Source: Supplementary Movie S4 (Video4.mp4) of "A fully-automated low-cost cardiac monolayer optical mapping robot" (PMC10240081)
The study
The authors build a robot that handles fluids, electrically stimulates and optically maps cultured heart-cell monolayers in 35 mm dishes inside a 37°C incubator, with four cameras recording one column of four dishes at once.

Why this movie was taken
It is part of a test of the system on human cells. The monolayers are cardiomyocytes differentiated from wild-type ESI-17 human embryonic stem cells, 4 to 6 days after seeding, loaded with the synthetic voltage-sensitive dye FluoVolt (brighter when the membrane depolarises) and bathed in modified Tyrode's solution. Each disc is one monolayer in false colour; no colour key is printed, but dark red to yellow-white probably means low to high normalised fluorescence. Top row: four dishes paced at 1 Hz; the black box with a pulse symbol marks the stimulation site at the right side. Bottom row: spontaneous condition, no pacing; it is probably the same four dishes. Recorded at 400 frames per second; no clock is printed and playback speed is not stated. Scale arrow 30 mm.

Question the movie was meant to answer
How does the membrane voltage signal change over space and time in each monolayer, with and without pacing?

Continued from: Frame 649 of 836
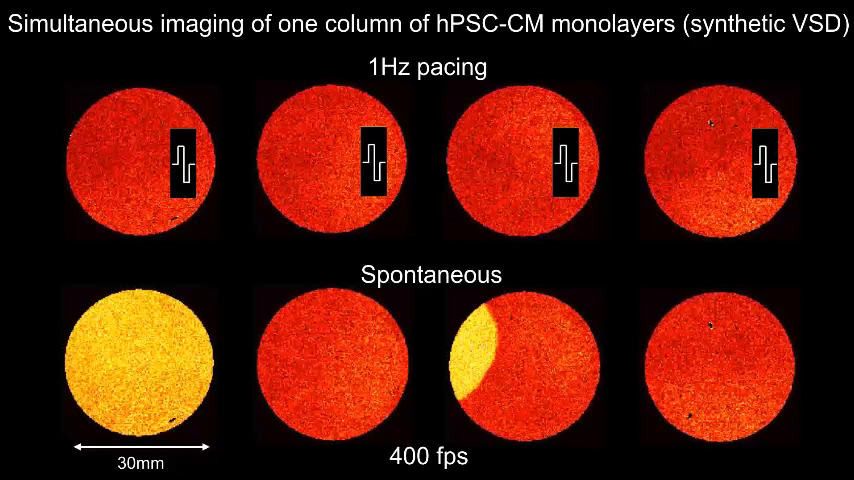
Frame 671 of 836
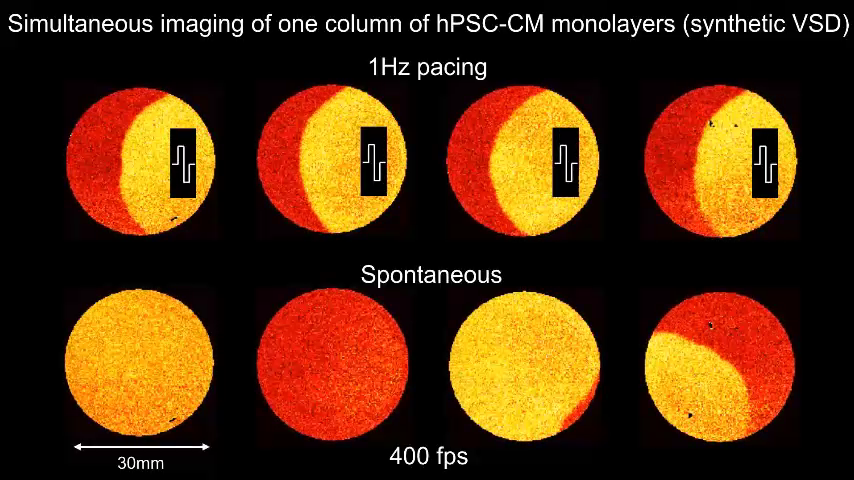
The paced sheets are captured a fourth time, on the same 200-frame schedule. In the third, the first cells to fire lie just inside the rim beside the electrode marker, so the origin may be partly hidden by the marker. Beyond it, the wave advances about 12 mm in 11 frames, still roughly 0.2 m/s.

The third unpaced sheet's wave becomes oblique, reaching the upper and mid-right rim before the lower right, where a sliver of cells is still resting. The lower-right rim is the farthest from the origin, and mean speed toward it is only about 6% below that toward mid-right, so distance explains most of the delay. It fires only about 6 frames after the upper right, less than its lag in recovering on earlier beats, so longer action potentials must account for most of that.

The fourth unpaced sheet fires again from its lower-left rim, supporting a stable pacemaker there, and spreads a convex front to about mid-dish without a break. Cells at that rim also brightened slowly before firing, unlike those elsewhere in the sheet.

The first sheet's plateau declines almost uniformly; the second remains in diastole.

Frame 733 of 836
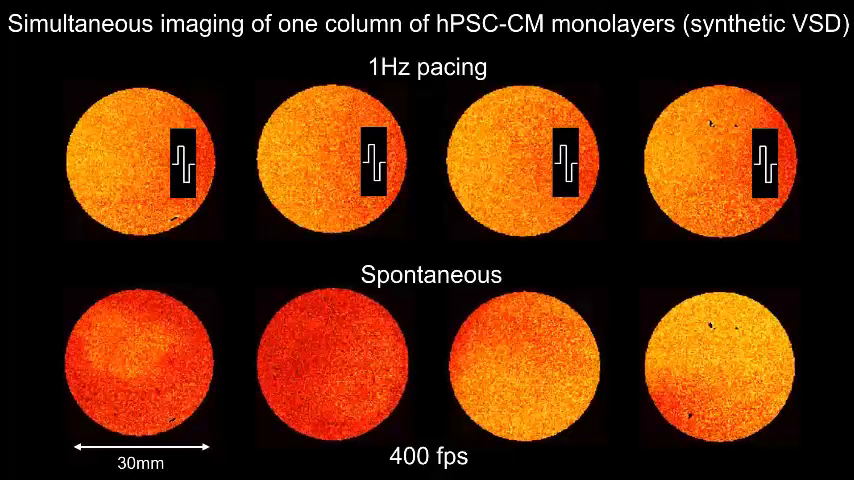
All four paced sheets carry the fourth beat into recovery without block. A far-rim sliver in the first and fourth is excited last, by about two movie frames. That lag is probably too short to account for their late-recovering patches on earlier beats. After a slow plateau decline, repolarisation begins as a low-FluoVolt area at the stimulated rim.

The fourth unpaced sheet's front reaches the upper right, where its last resting cells depolarise. Because this beat nearly coincides with the paced one, the rows can be compared side by side. Lower-left cells already recover, much as cells at the paced sheet's stimulated rim do, while the upper half stays in a higher plateau than most of the paced sheet. If they are the same dish, slow beating probably prolongs action potentials most in that upper region.

The third's late lower-right cells finish activating, and recovery again starts at the upper left. The first recovers inward from its rim, leaving an upper-central island, as before. The second stays in diastole.

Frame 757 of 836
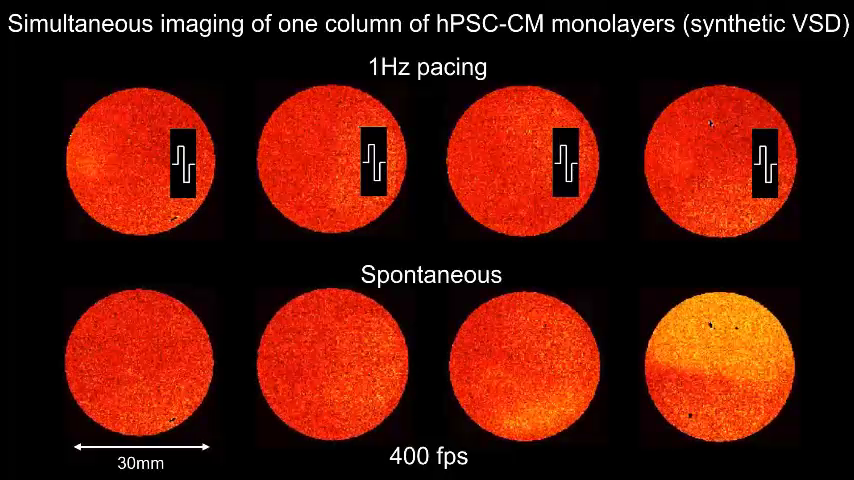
The fourth sheet gives the clearest sign so far that repolarisation differs regionally between conditions. Paced and unpaced beats started almost together, yet the paced sheet is now nearly at rest while the upper half of the unpaced one stays in plateau. Its lower half recovered on about the paced schedule, spreading from left to right, before the boundary slowed at mid-dish. If this is the same dish, its upper cells may prolong their action potentials disproportionately at slow rates; distinct regions of long and short action potentials, with different rate responses, occur in human embryonic stem-cell-derived clusters (PMC4700458). But the front also crossed this upper third at about 0.7 mm per frame, against 1.1 in the lower third and in the paced sheet, and a longer diastole would not normally slow conduction. A change between recordings, such as local cooling, or the different activation direction could contribute.

The other paced sheets recover from the stimulated side within about 24 frames (0.12 s), and the first and fourth again show late far-side patches, the first's still faintly visible. The first unpaced sheet's island repolarises completely, and the third shrinks to its usual lower-rim remnant. In the second, the right side stays level while the left rim begins its slow pre-beat rise.

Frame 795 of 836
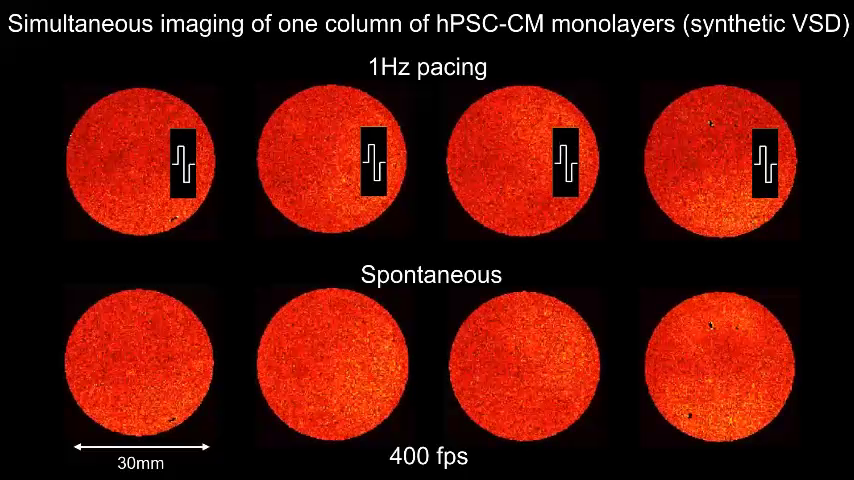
The upper half of the fourth unpaced sheet finally repolarises, bringing all eight sheets to rest together. Its cells lose FluoVolt signal largely in place, while the depolarised region narrows from its sides to an upper-central remnant that is almost gone by the end. This looks like many long action potentials ending at similar times rather than a wave. Gap-junction current drawn by recovered neighbours probably hastens recovery at the edges. These cells fired shortly after frame 671, so they stayed depolarised for roughly 0.5 to 0.6 s if both rows share a time base, against less than about 0.45 s in the paced fourth sheet. Again the lower half does not re-excite, so the long voltage difference remains harmless.

The lower-rim remnant in the third and the far-side patch in the first paced sheet also fade. The second unpaced sheet has not fired; its last interval of about 290 frames predicts a beat only near the movie's end. Its faint one-sided elevation persists without a front, still favouring uneven baseline.

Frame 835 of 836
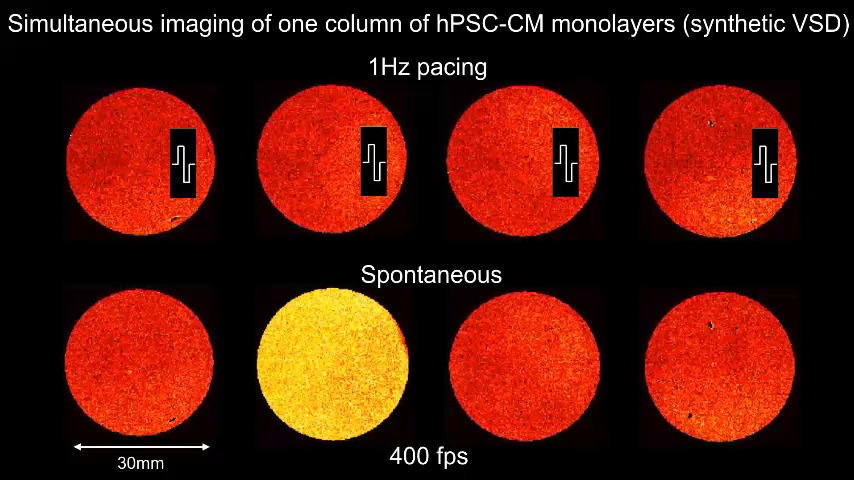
The second unpaced sheet fires about 285 frames after its last beat, or roughly 1.4 s, as predicted if both rows share a time base. Cells at its usual left-rim site lead after another slow FluoVolt rise of roughly a tenth of the action potential signal, so the same pacemaker has now driven three beats. One wave depolarises all but a sliver at the upper-right rim.

The front covers about 0.85 mm per frame over the left of the dish and about 1.15 on the right, as on both earlier beats. A speed map this repeatable is probably set by the tissue. Front flattening may add to the early acceleration, but slower conduction on the left, where action potentials are also longest, is the likelier main cause.

The other sheets stay in diastole. Over the movie, 1 Hz pacing imposes reliable one-sided conduction on all four sheets, while unpaced sheets keep independent, slower rhythms from recurring rim sites, with recovery patterns that are locally reproducible.

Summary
Each sheet of human stem-cell-derived cardiomyocytes acts as one excitable tissue. Sodium current probably drives the upstroke, gap junctions pass excitation onward, calcium current holds the plateau and potassium current restores rest. Two hundred movie frames should equal one 1 Hz cycle, so a frame is about 5 ms if playback is uniform. Electrodes captured all four paced sheets on four beats exactly 200 frames apart, with fronts near mid-dish at about 0.33, 1.33, 2.33 and 3.35 s (frames 67, 267, 467 and 671). Waves crossed without block at 0.21 to 0.23 m/s, action potentials lasted about 0.33 to 0.41 s, and recovery began on the stimulated side, leaving the sheets at rest before each stimulus. All four unpaced sheets fired independently, every 1.39 to 1.45 s if both rows share a time base. Their beats began at recurring rim sites, one in three sheets and two in the first, and cells at these sites brightened slowly before each beat, as pacemaker cells should. Unpaced action potentials varied far more across each sheet, from the paced value up to about 0.5 to 0.6 s, most strikingly in the upper half of the fourth.

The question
The movie answers the question clearly for where and in what order cells depolarise, but only partly for the rest. Pacing imposes one front from the electrode across every sheet (frames 67, 75, 267, 467), followed by gradual recovery (141, 349, 547). Without pacing, sheets beat out of phase from their own rim sites: left or lower left in all four, with an extra upper-rim site in the first (67, 349, 363, 649). Waves there are slower, about 0.15 to 0.2 m/s on average, and recovery is less uniform (201, 467, 757). The fastest, shortest-action-potential regions of the unpaced sheets match the paced sheets, which supports a shared time base. The movie does not give absolute millivolts or certain dish identity, and normalised FluoVolt cannot separate fixed resting voltage differences from uneven baseline.

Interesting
The fourth unpaced sheet repolarises in two halves, with a boundary that creeps near mid-dish (frames 201, 467, 757). Its upper cells combine long action potentials with slow conduction. I am confident of the pattern, less of the cause: slow beating could lengthen action potentials but would not normally slow conduction, so a change between recordings is possible. Pacing that dish at several rates and from opposite sides, with temperature mapped, would separate rate, direction and local conditions.

The first unpaced sheet fires at two rim sites, and the upper one lags by about 0.15, 0.12 and 0.08 s on successive beats. The shrinking lag, and a slow rise of its own at each site before firing, favour two pacemakers with slightly different periods over a hidden conduction path. A longer recording should show the upper site take the lead.

Leading spontaneous sites all lie on the left or lower-left rim, and in most sheets, paced or not, the longest action potentials lie left of centre. Low electrical load at edges would favour any rim position, so a shared cue such as uneven seeding, temperature or illumination is possible, though four dishes could coincide by chance. Rotating dishes between recordings and mapping cell density and temperature would help.

